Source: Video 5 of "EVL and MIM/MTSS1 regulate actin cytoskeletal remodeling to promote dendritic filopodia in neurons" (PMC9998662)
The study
The authors film dendritic filopodia, thin actin-rich protrusions from dendrites, in cultured mouse cortical neurons, and test what the Ena/VASP-family actin regulator EVL does in them.

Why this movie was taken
To compare EVL versions put back into live EVL-knockout neurons at day 11 in vitro. Ten panels, each a dendrite segment. Top, left to right: mEmerald alone (KO), ΔPFN (no profilin-binding site), ΔGAB (no G-actin binding), ΔActinPoly (neither), ΔGAB-FAB (no G- or F-actin binding). Bottom: wild-type EVL, ΔEVH1, EVH1 domain alone, PRD (proline-rich domain) alone, EVH2 domain alone. EVL proteins carry mEmerald; mRuby2-LifeAct marks F-actin. The same 5 min is shown in three phases: merge (mEmerald cyan, LifeAct magenta); LifeAct colour-coded by intensity; mEmerald in rainbow (red highest, purple lowest) with the LifeAct border outlined. TIRF imaging, one frame per 5 s, printed clock 0 to 300 s. Scale bar 10 µm.

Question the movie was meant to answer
How do protrusion shape, protrusion movement and mEmerald distribution compare between the EVL versions?

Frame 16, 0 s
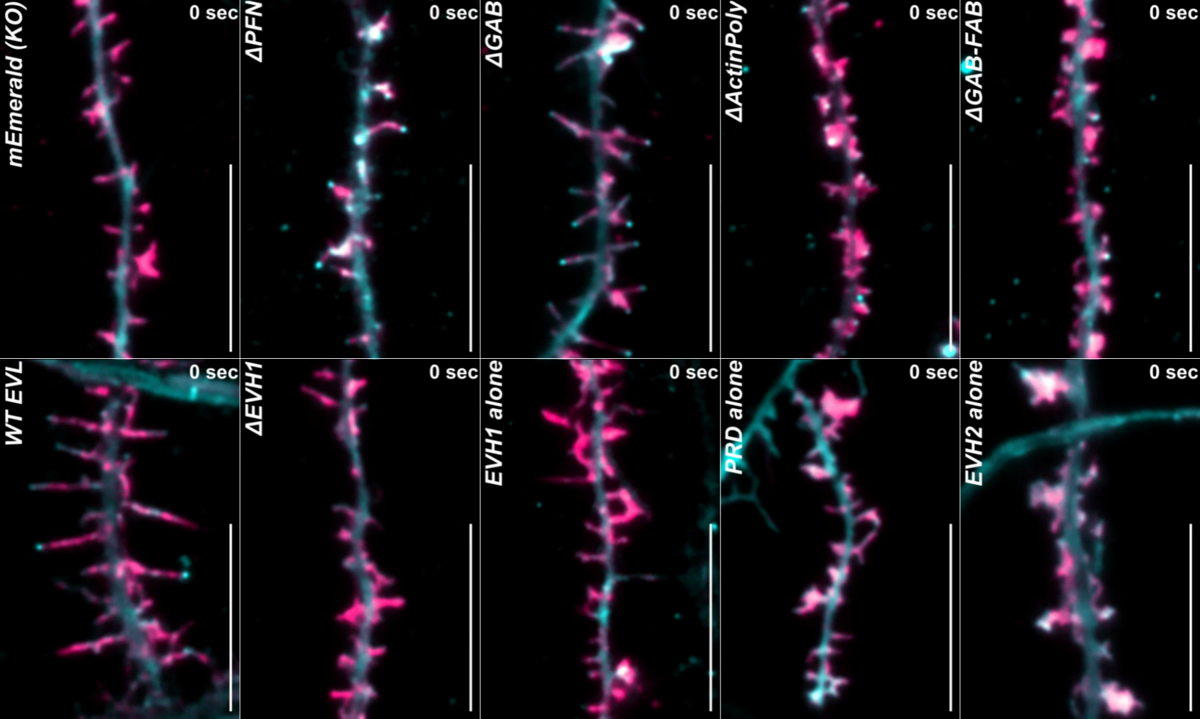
These dendrites are building filopodia, thin F-actin-filled protrusions that explore for axonal partners and, in other work, can mature into spines. Ena/VASP proteins generally work as tetramers at barbed ends. The EVH1 domain docks on proline-rich partners at the membrane, the PRD recruits profilin-actin, and EVH2 binds G-actin (GAB) and F-actin (FAB) and tetramerizes, so filaments keep elongating and resist capping. Putting EVL versions back into knockout neurons asks which of these activities protrusions need.

At the start, the wild-type EVL dendrite carries many long, slender filopodia, with LifeAct along their shafts and EVL concentrated at several tips, where elongation would occur. ΔGAB also accumulates at tips of thin filopodia, so G-actin binding seems dispensable for getting there; ΔPFN marks some tips too, among brighter clumps. The knockout dendrite with mEmerald alone has mostly short protrusions and some broad actin patches, its mEmerald filling the shaft. ΔActinPoly, ΔGAB-FAB and ΔEVH1 dendrites look similarly stubby and mostly lack tip enrichment, although a few ΔActinPoly and ΔGAB-FAB ends carry a bright focus. EVH1 alone gives a mixture, including thick and looped protrusions. Dendrites with PRD or EVH2 alone bear wide, actin-rich expansions where mEmerald overlaps LifeAct, which for EVH2 probably reflects F-actin binding. Each version is one segment, and motility cannot be judged yet.

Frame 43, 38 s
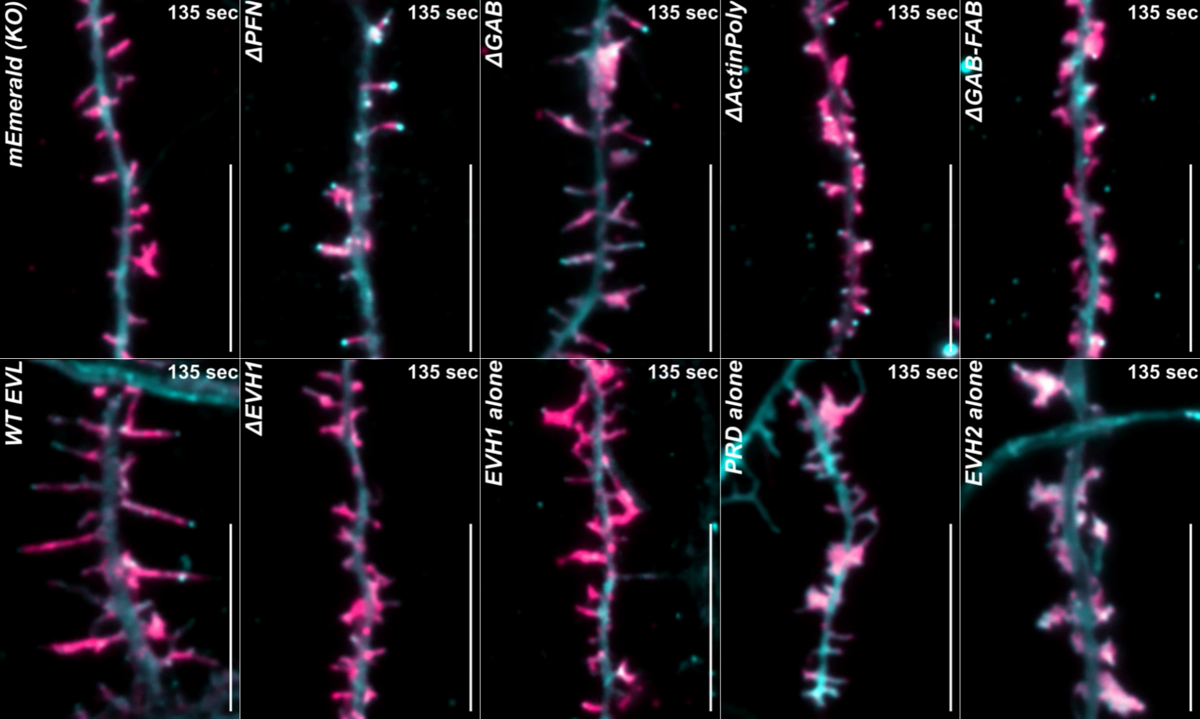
Over these 135 s on the printed clock, the dendrites keep remodelling their actin, but into different structures. With wild-type EVL, most long filopodia persist as slender shafts and two extend. One lengthens by about 1.5 µm in the first 70 s with an EVL focus carried at its advancing end most of the way, consistent with sustained barbed-end elongation; the other gains roughly 1 µm while its tip focus comes and goes. ΔGAB and ΔPFN continue to mark filopodial tips, so neither G-actin nor profilin binding alone seems essential for tip localization; ΔGAB also accumulates within a broad actin patch that grows on the upper shaft.

ΔActinPoly puncta appear and fade at ends of stubby protrusions, so it can reach tips without supporting long filopodia in this segment. Its upper actin patch swells by 45 s, stays large past 75 s, then shrinks by 120 s. On the ΔEVH1 dendrite, lower protrusions gather into a broad actin mass from about 20 s that breaks into spikes by 90 s. EVH2 alone fills an expansion that spreads and then breaks up, and the upper PRD patch broadens before becoming narrower and more pointed. These fluctuations probably reflect branched-network assembly and disassembly. Knockout and ΔGAB-FAB protrusions change shape but remain mostly short, so stubby does not mean static.

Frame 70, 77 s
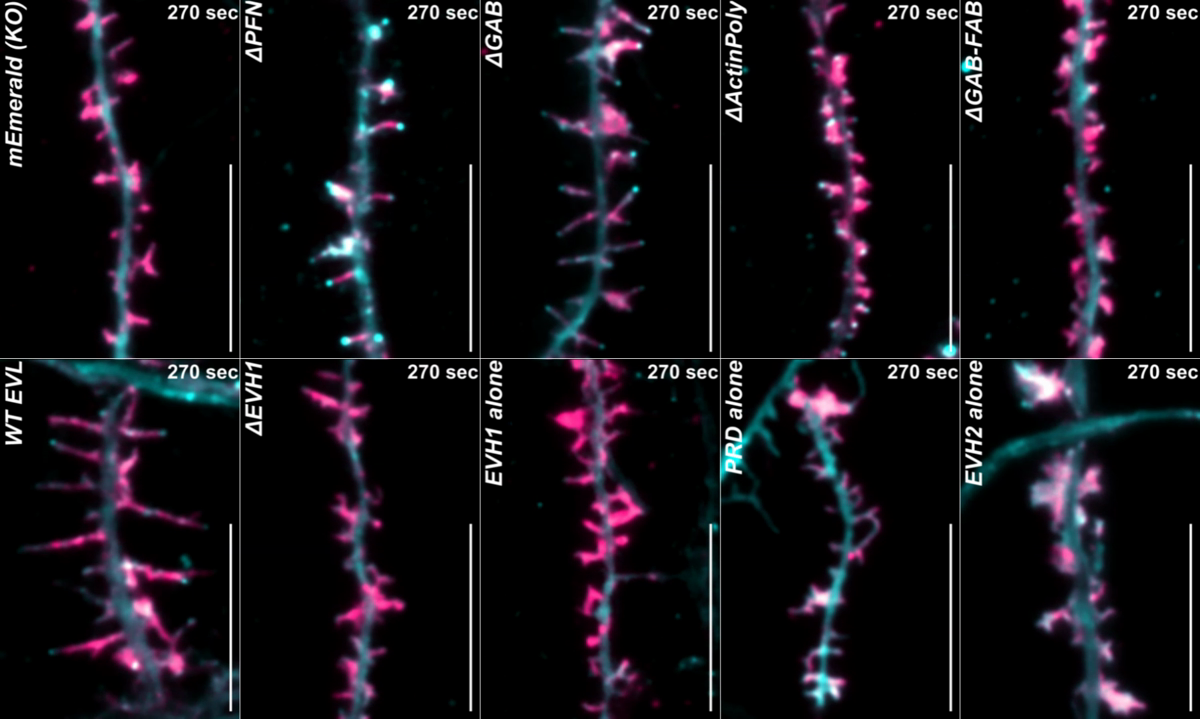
The dendrites keep turning over actin, and the difference between versions now lies in what the protrusions become. Wild-type EVL filopodia stay slender but individual ones switch direction: the one that extended earlier loses almost 2 µm by 195 s, then regains about 1.4 µm by 250 s, as expected if elongation and retrograde loss alternate in dominance. ΔGAB's large shaft patch breaks down by about 180 s and another spreads farther down, while nearby thin filopodia persist with tip puncta that brighten and dim. Tip residence therefore seems dynamic and separable from patch turnover.

On the ΔPFN dendrite, one filopodium shortens into a thicker stub yet keeps its bright tip, so ΔPFN at the tip does not guarantee net elongation. A new filopodium nevertheless emerges from about 205 s and reaches roughly 1.7 µm by 260 s with ΔPFN at its end, so losing the profilin site does not prevent a filopodium from forming. ΔPFN also becomes more concentrated in two side clumps. ΔActinPoly puncta come and go on protrusions that remain short. The mid-shaft PRD patch collapses, leaving thin protrusions, as the upper one spreads again. EVH2-filled expansions also persist or regrow, probably because EVH2 binds filaments without EVH1-dependent placement at the membrane.

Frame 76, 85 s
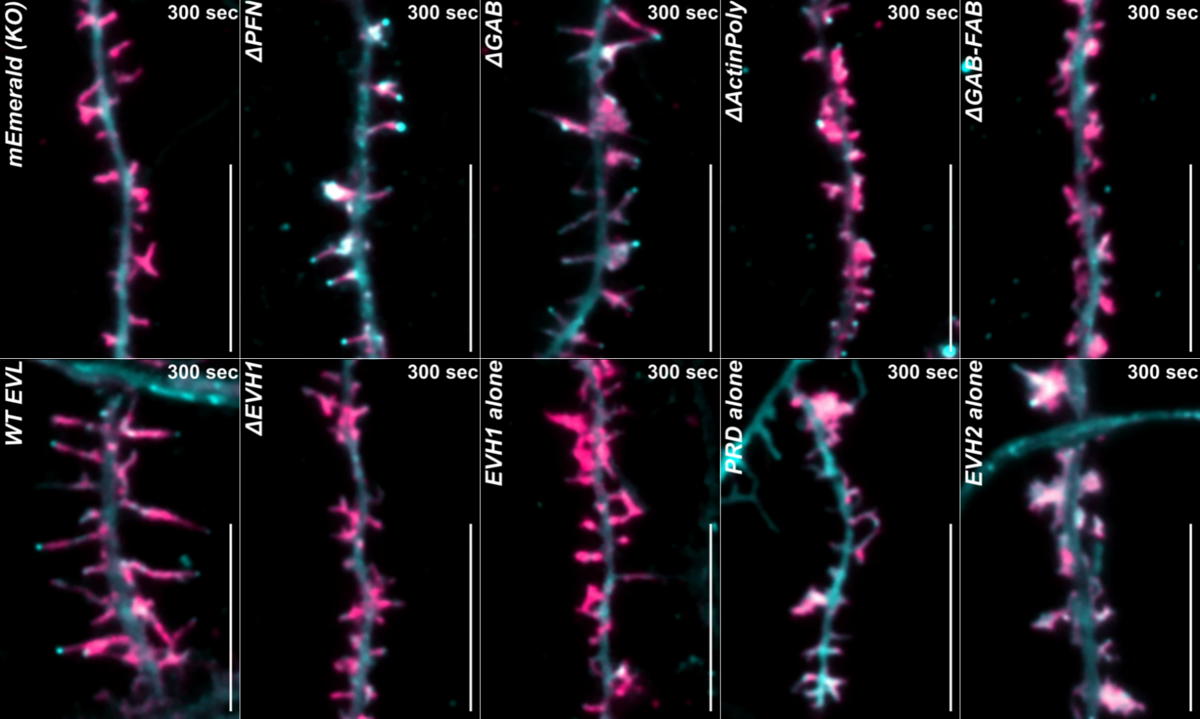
Actin on several dendrites switches from bundles to broad networks within 10 to 20 s, so thin and wide protrusions are interconvertible states. On the ΔGAB dendrite, a thin filopodium whose tip punctum brightens around 285 s gains a fan-shaped veil by 300 s, with the punctum still at its outer end. Tip ΔGAB therefore does not prevent lateral spreading, which probably reflects local branched assembly, although membrane folding over could look similar.

EVH1 alone shows a related change: protrusions in the upper segment form a loop that fills into a LifeAct-rich mass with little mEmerald, so that actin builds up without visible EVH1 enrichment. A ΔActinPoly protrusion also swells as nearby puncta fade. Meanwhile, the lower ΔPFN clump shrinks, leaving thin, tip-marked filopodia.

Wild-type filopodia remain long and slender, and EVL brightens at two tips, supporting regulated tip exchange. Knockout, ΔEVH1 and ΔGAB-FAB protrusions remain mostly short.

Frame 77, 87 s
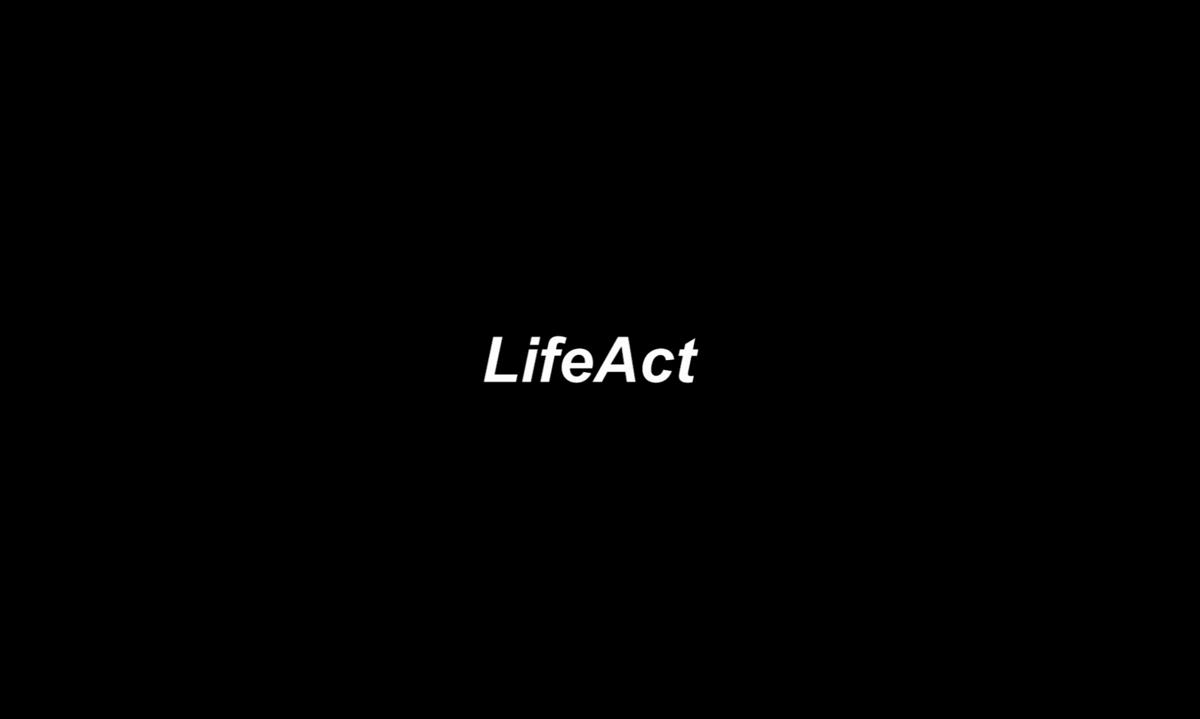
No dendrite is visible here: the title card ends the merged view at 300 s and introduces the same 5 min as LifeAct alone, so it adds no evidence of actin turnover, and what follows will not be new behaviour.

F-actin on its own can test the readings so far. LifeAct reports where filaments are dense, but not whether they are bundled or branched, so my branched-network explanation for the broad patches remains an inference from their shape. The intensity map should show whether the wide PRD, EVH2 and EVH1 expansions hold more F-actin than slender wild-type shafts, and whether the ΔGAB veil is actin-filled. Comparisons between neurons will need care, because LifeAct brightness also depends on expression and closeness to the coverslip in TIRF.

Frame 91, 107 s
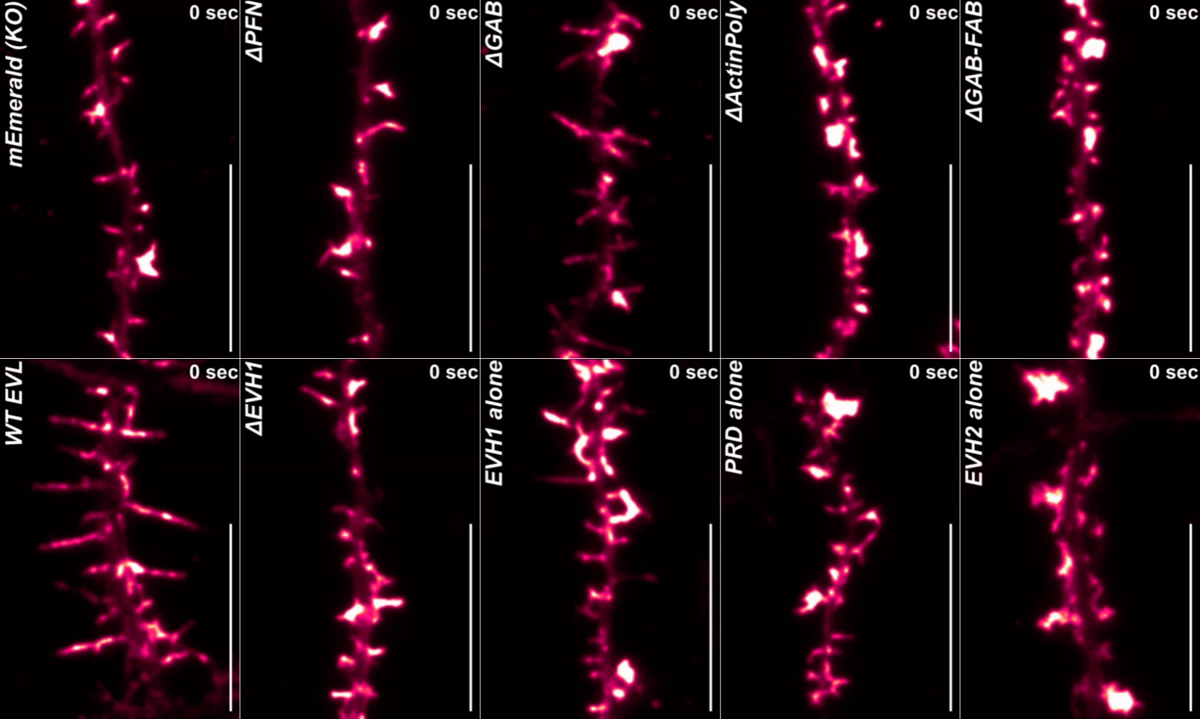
The movie is back at 0 s, so no time has passed for these neurons. With LifeAct alone, the dendrites differ mainly in how they arrange F-actin. Wild-type EVL filopodia spread it along slender shafts, brightest in short stretches, some toward the outer end, while the widest PRD and EVH2 expansions reach the top of the scale.

ΔActinPoly and ΔGAB-FAB dendrites carry many equally bright, compact clumps against the shaft, and the knockout has one prominent patch. Short protrusions therefore need not lack F-actin; in these cells filaments probably accumulate without being drawn into long parallel bundles. ΔGAB combines dim, thin filopodia with two dense patches, so both architectures coexist on one dendrite. One EVH1-alone structure is a bright rim around a dim centre, suggesting a curved bundle or ruffle edge rather than a filled network.

The brightest patches saturate, and filopodia thinner than the resolution limit look dimmer, so brightness cannot rank filament density precisely.

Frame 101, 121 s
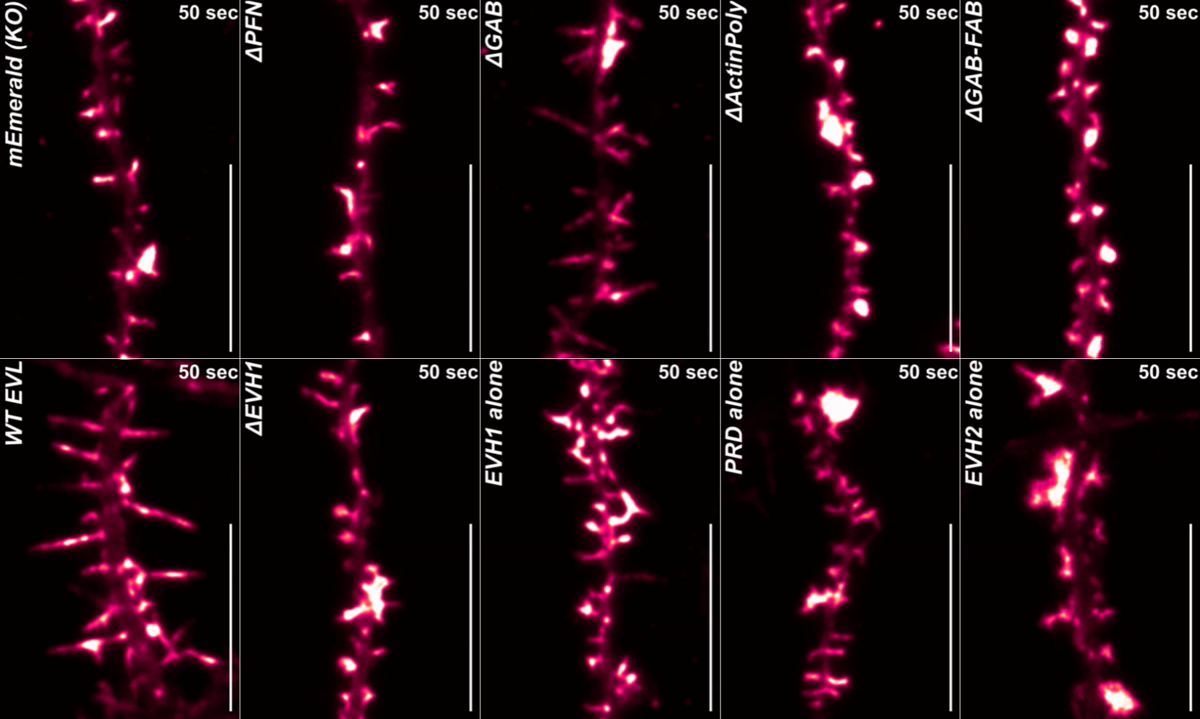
F-actin alone shows these dendrites forming and dismantling dense patches within tens of seconds, while wild-type EVL filopodia mostly keep their slender form. On the EVH2 dendrite, a small patch spreads into a diffuse dome by 15 s, then becomes denser and stretches along the shaft by 35 s. This fits a ruffle-like network that spreads and then compacts or folds back, although TIRF would also brighten it if it settled onto the coverslip. The upper EVH2 patch narrows to a small body with one tapered spike, so EVH2-expressing cells can still draw a bundle out of a broad network.

On the ΔEVH1 dendrite, lower protrusions gather into a broad actin mass from about 20 s, so it is not limited to short protrusions. The upper EVH1-alone mass fills, then splits into small protrusions by 50 s, while its ring opens into a hook without filling, favouring a curved bundle. ΔGAB's lower patch gives way to a thin filopodium. The knockout patch draws out into a two-armed fork by 10 s and is a compact wedge again at 50 s, so a dendrite without EVL also passes between patch and bundle-like forms.

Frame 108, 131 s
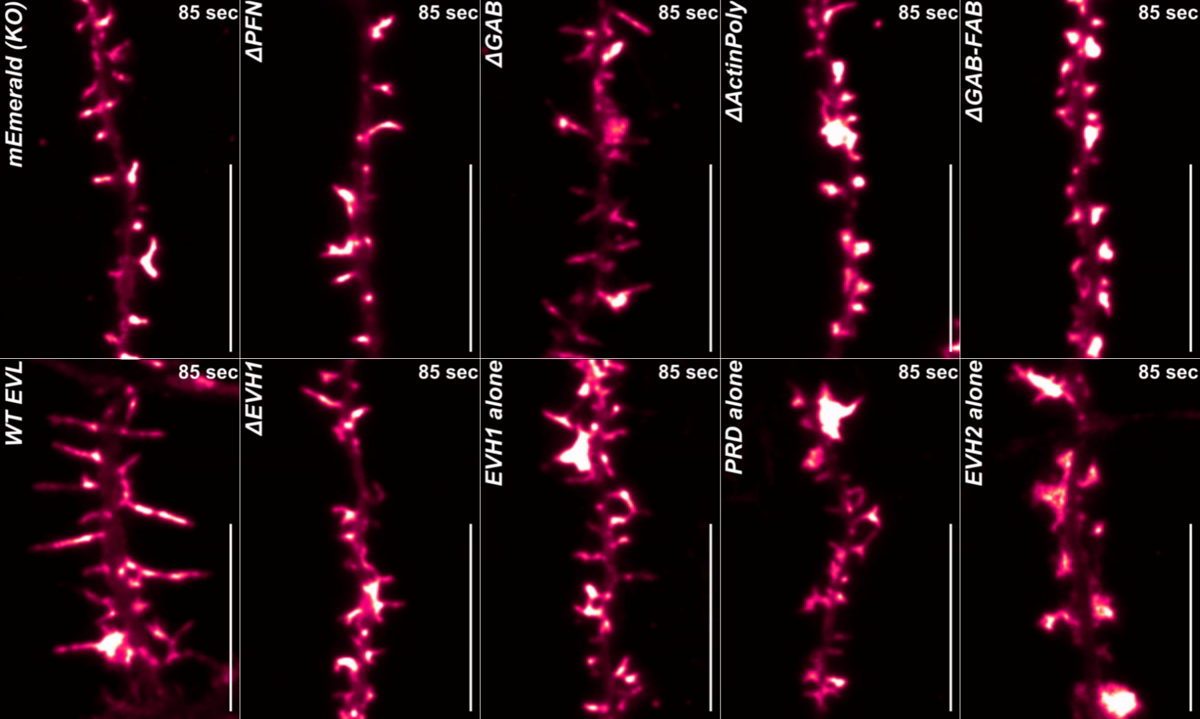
Dense F-actin patches are resolving into thin bundles on some dendrites while new ones assemble on others, so patch and bundle are stages these protrusions move between in both directions. The knockout patch, compact at 50 to 60 s, opens again into a slender, curved fork by 70 to 85 s, so bundles can emerge there repeatedly without EVL, probably through other actin regulators, including the related Mena and VASP. The ΔEVH1 mass likewise shrinks, leaving small spikes.

The opposite happens with EVH1 alone: neighbouring protrusions merge from about 60 s into a saturated mass that lasts to 85 s, while its hook curls back toward a ring. EVH2's large patch spreads, then dims and breaks up, as expected if disassembly overtakes assembly.

Wild-type EVL does not exclude patches either: F-actin accumulates near a lower filopodium's base from about 75 s, yet its shaft still projects. On the ΔGAB dendrite, a long filopodium shortens to a bright-ended stub as a diffuse patch appears on the shaft beside it.

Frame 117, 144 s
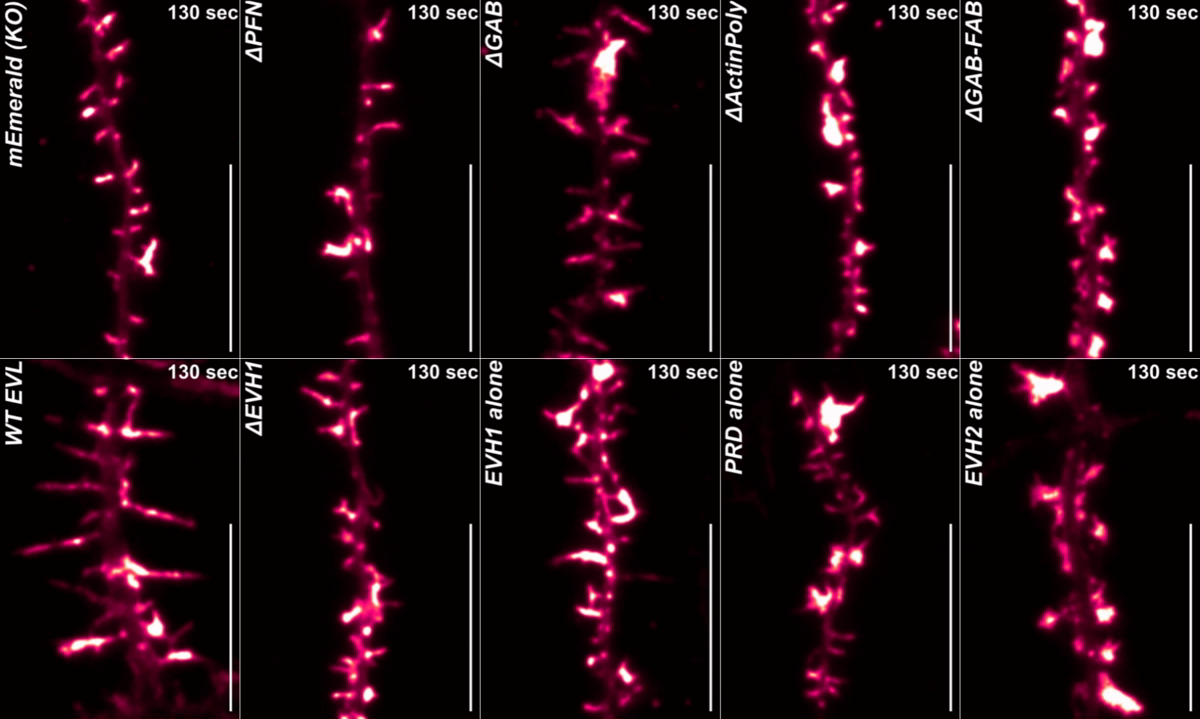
Dense actin on these dendrites keeps turning over in under a minute, and one patch can have several fates. With EVH1 alone, the saturated mass shrinks by 100 s into a curved strip along the shaft, while a neighbouring protrusion thickens from about 110 s. Farther down, a short stub grows within about 25 s into a thick, tapered spike more than 2.5 µm long by 130 s, so these neurons can still elongate bundles, probably using their remaining Mena and VASP. The ring keeps a dark centre as its lower limb thickens by 95 to 100 s, and its limbs join into one bright curve by 130 s, which supports a curved bundle or ruffle edge over a filled network.

PRD alone shows the fastest reversal: a small patch brightens by 110 to 120 s and is gone by 130 s, leaving thin protrusions, while a denser patch appears at mid-shaft. ΔGAB's diffuse mid-shaft patch fades before another assembles higher up from about 120 s, suggesting transient, local assembly bursts.

Wild-type EVL's basal patch disperses by 100 s, and F-actin then builds up in a thickened lower filopodium while other filopodia stay slender.

